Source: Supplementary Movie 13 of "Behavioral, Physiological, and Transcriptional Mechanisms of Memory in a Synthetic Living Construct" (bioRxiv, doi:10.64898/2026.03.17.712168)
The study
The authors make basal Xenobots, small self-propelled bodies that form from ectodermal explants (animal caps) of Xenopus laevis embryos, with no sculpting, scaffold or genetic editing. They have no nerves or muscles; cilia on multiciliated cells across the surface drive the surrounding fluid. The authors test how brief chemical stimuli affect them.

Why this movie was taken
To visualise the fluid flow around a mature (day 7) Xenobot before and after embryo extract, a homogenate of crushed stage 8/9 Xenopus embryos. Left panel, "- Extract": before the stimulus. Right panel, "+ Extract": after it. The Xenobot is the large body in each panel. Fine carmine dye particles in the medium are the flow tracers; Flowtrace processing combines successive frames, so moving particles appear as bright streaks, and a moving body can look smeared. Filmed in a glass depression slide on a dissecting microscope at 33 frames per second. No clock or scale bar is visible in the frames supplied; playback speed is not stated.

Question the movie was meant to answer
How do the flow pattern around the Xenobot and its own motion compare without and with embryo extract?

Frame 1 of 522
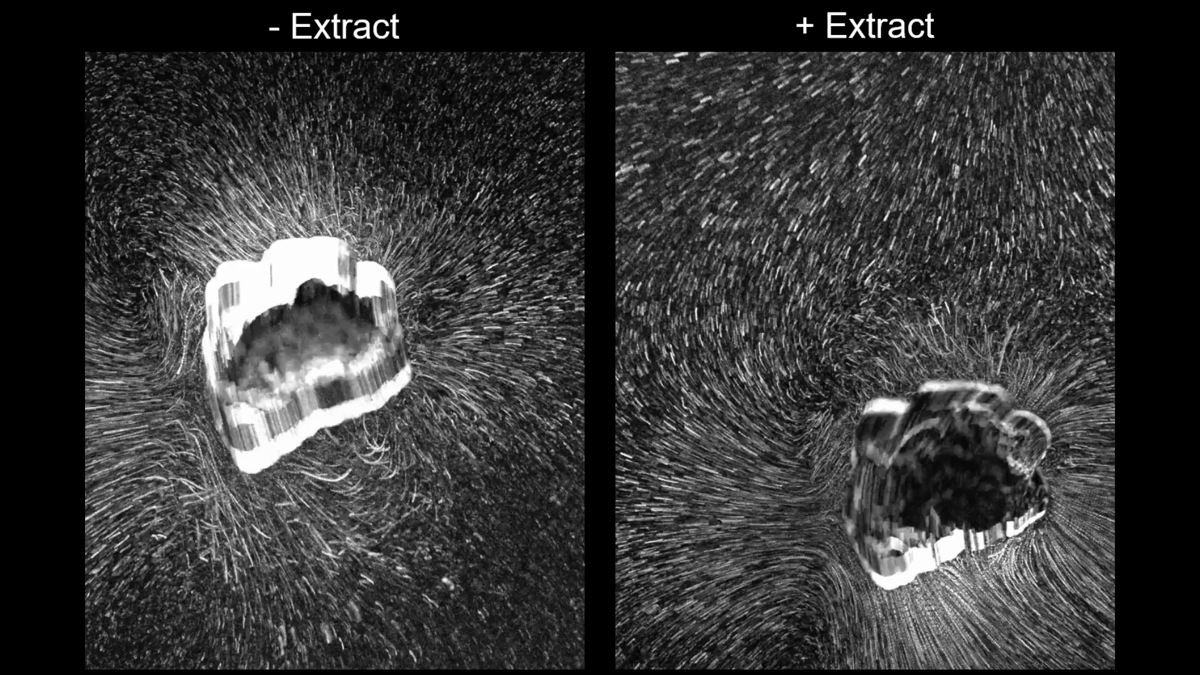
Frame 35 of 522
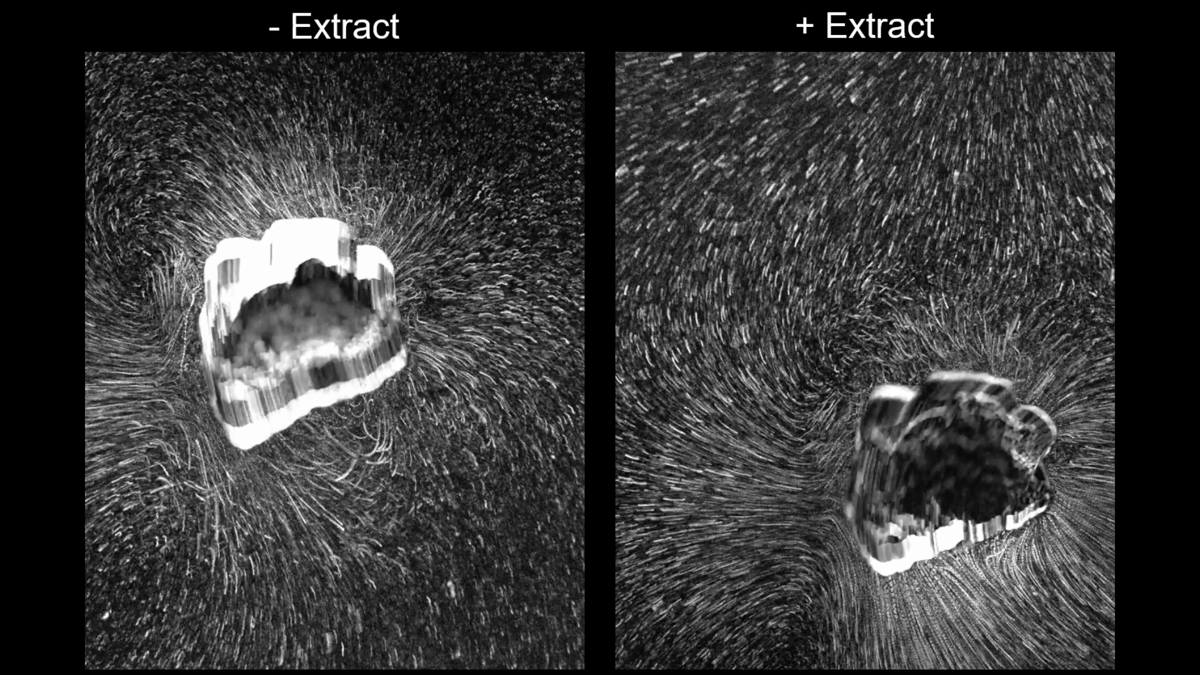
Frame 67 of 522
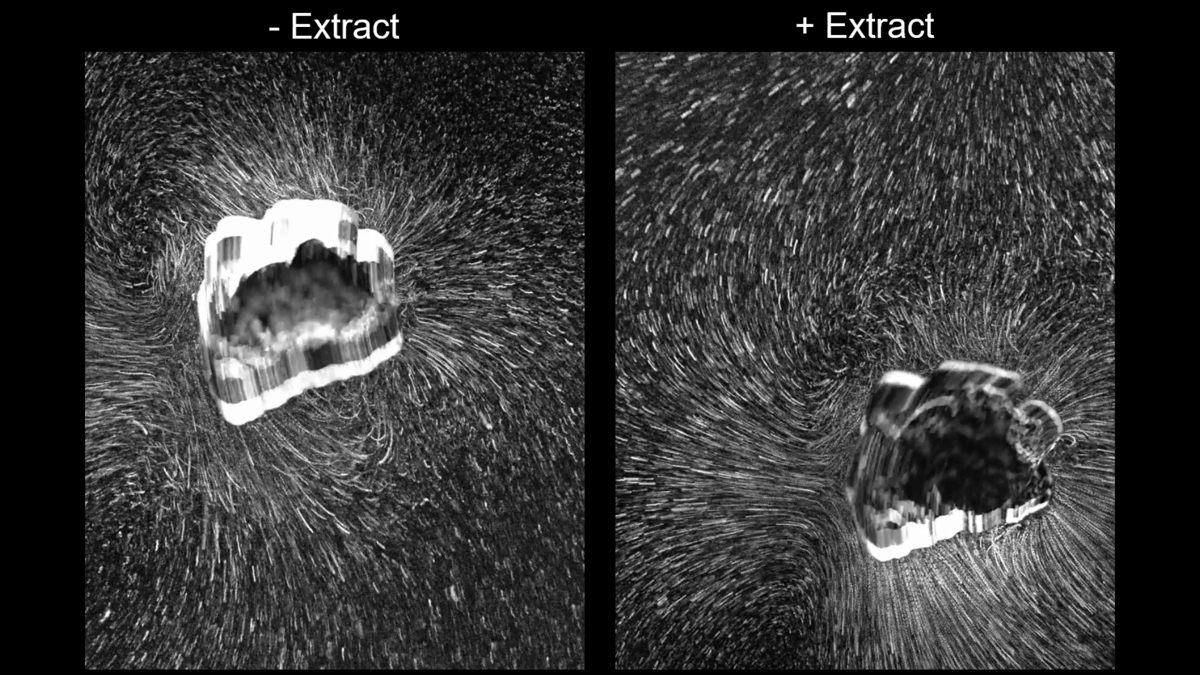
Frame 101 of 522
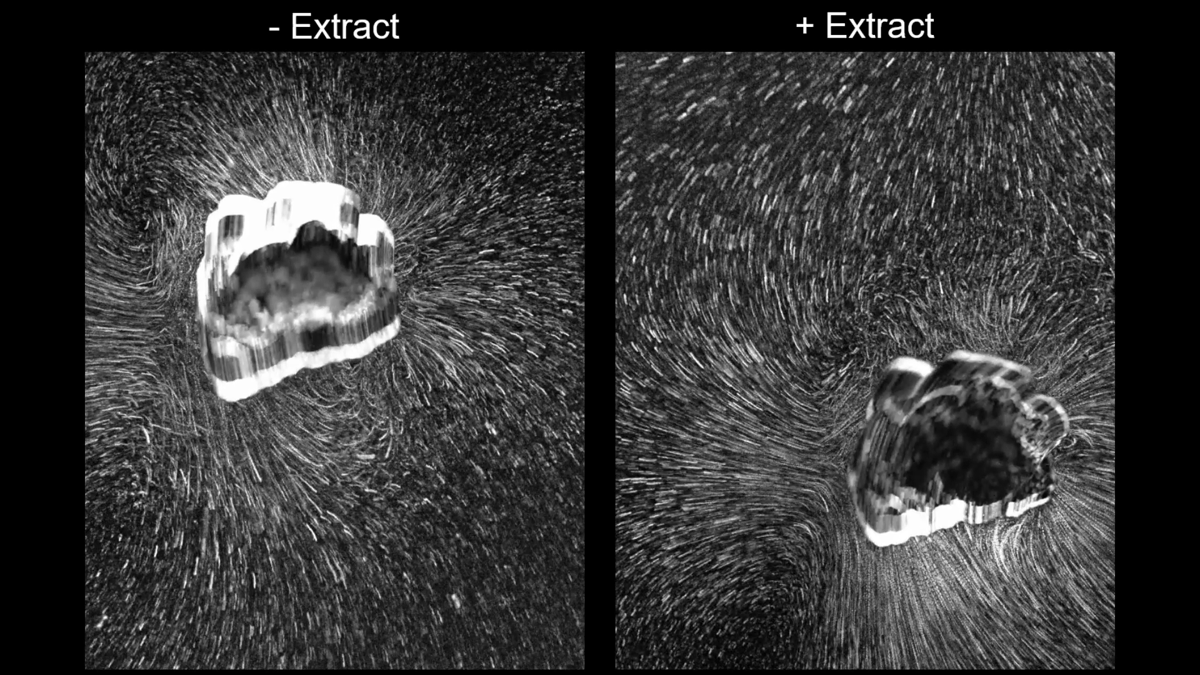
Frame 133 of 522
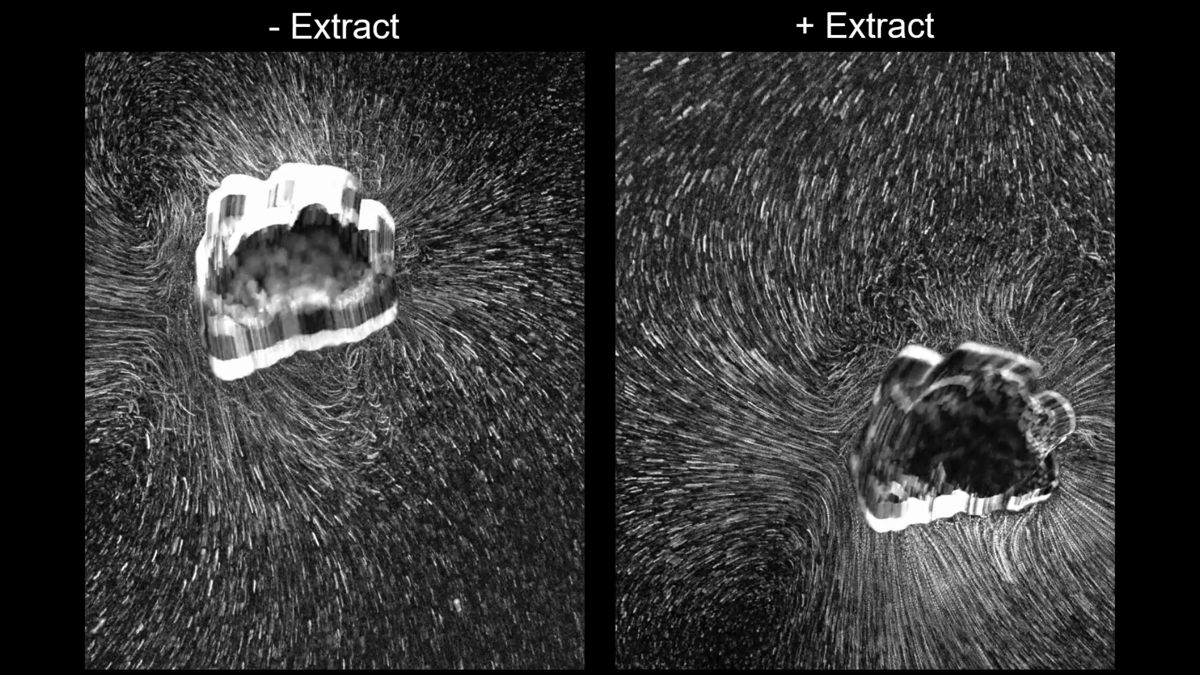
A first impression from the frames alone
The unstimulated body swims toward its own forward outflow, yet is the faster of the two. Seen: before extract a dense fan stands off the lobes, the leading end, while tracks also fan from the rear and converge on the flanks. After extract the lobe-side fan is looser and later curls beside the lobes, while the rear fan is long. The summary's cited velocity maps give outflow at both ends before extract and mostly rear outflow after it. Established: cilia pushing fluid forward are pushed backward themselves. Inference: losing front outflow and strengthening the rear jet should speed the body up, but it slows. The in-plane jets are therefore a poor guide to net thrust here. The front outflow may come from cilia whose reaction is cancelled or directed out of the plane, or the body may be pressed against the glass after extract.

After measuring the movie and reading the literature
Stronger rear jet, yet one Xenobot swims slower
In one Xenobot, filmed once before and once after embryo extract, the body moved about 43% slower after extract although its fastest rear jet was about 1.5 times faster, and the forward flow at its leading side was not lost but became narrower and shifted to one side.

What could not be tested comes first: force balance, out-of-plane flow and height above the glass are not visible, and body speed in the other three before/after pairs is not in the movies I opened. Everything below on speed and jets is one Xenobot, one recording before and one after extract; the file repeats one sequence.

Seen. Before extract the body moves at 0.62-0.68 px/frame, after it at 0.36-0.37, in 4 of 4 time blocks each. The authors' velocity movie of the same case has the same order, and rear jets calibrate alike in both panels, so a clock mismatch is unlikely. The rear jet is about 1.5 times faster after extract. Water at the lobes moves forward before extract, as the reader said.

Not seen. The forward flow is not lost. Forty pixels ahead it averages 0.42-0.50 px/frame before and 0.40-0.43 after; it is then narrower, on the right-hand lobes, and fades sooner. This meets one of the reader's refuting conditions. The authors' statement that some thrusts dissipated fits the left-hand lobes, not the whole leading side.

Relative to the body. Before extract mean forward flow stays below body speed in 4 of 4 blocks; after extract it exceeds it at 40 px in 4 of 4, though not at 16 px or beyond 64 px. Synthetic streaks read 4-8% low, too little to reverse this. Much of the earlier fan may thus be water carried with the body.

Against this: the authors' colours make the lobe band faster than the body centre; single windows before extract exceed body speed at some lags; and in Movie 9, another unstimulated Xenobot, mean forward flow exceeds body speed. I therefore put this explanation at about 50%.

Flow from both ends with inflow at one flank is roughly pusher-like (inference), but that term is as large after extract, and net in-plane outflow shows that water arrives from above or below. Why the body slows is untested. Mean flow turning rearward would fit added drag or contact with glass; a tilt or changed focal plane fits too.

Repeats. Slowing does not repeat in Movie 1: 53-69 px per 12 frames once it is moving in the extract panel, against 39-67 before, zoom unverified. Fig 1H reports faster rotation. So slowing is one example, not an effect of extract in general.

The paper plots both flows but, in the passages read, does not subtract body motion or report this slowing. No other paper was opened. What survives of the reader's idea is narrow: in this individual the fastest in-plane jet does not predict speed, as ordinary low-Reynolds-number physics allows.

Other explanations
(a) Added drag or partial contact with the glass after extract, so the body pumps more than it swims: about 30% as a contributor to slowing. For: mean in-plane flow along the heading is -0.17 to -0.23 px/frame after, against +0.11 to -0.14 before. Against: no height, contact or force is visible; the right ring is clipped (29-36 of 36 points); background drift exists. 
(b) A real front jet whose reaction is cancelled or directed out of plane (reader's idea): about 30%. For: authors' colours before extract, Movie 9, and local flow above body speed after extract. Against: the pre-extract mean below body speed. 
(c) Changed posture or focal plane between panels: about 30% as a contributor; the body looks different and a round blob is seen at its right after extract; not testable in one plane. 
(d) Mismatched clock or zoom: under 10%; cross-calibration agrees within about 10%. 
(e) Flowtrace artefact for flow direction: under 5%. 
Contributors can act together, so these do not sum to 100%.

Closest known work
Nearest paper opened: only the source preprint, 10.64898/2026.03.17.712168, read in part. Same: this recording, its reorganised flow and stronger peak flow. Left as new: body speed for this pair, flow compared with body speed, and persistence of forward flow. No other paper was opened, so novelty against the literature is weakly tested. Seen as search openings only: PMC13538562 (pushers, pullers and neutral swimmers have distinct flow fields that can be switched; synthetic particles); PMC6356347 and PMC9689807 (squirmer models); PMC3867405 (snail larval swimming speed does not correlate with ciliary beat frequency); PMC7017328 (ciliary flows around regenerating Stentor). That speed follows mean surface slip is established knowledge, not tested here.

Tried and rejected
Frames 257-522 as a second sample: repeats. Reading direction from streaks alone: replaced by correlating streak heads. First colour decoding of Movie 15 failed, redone by hue. Body speed from colour inside the body: not used for the main comparison, but reported as evidence against. Absolute speeds: no scale bar. Loss of front outflow as premise: rejected. Ring fit at 170 px on the right panel: weak, clipped. Movie 9 near-surface values use integer-pixel peaks, steps of 0.2 px/frame. A claim that extract moves the body from a pusher state to another: dropped, the m=2 term is as large after.

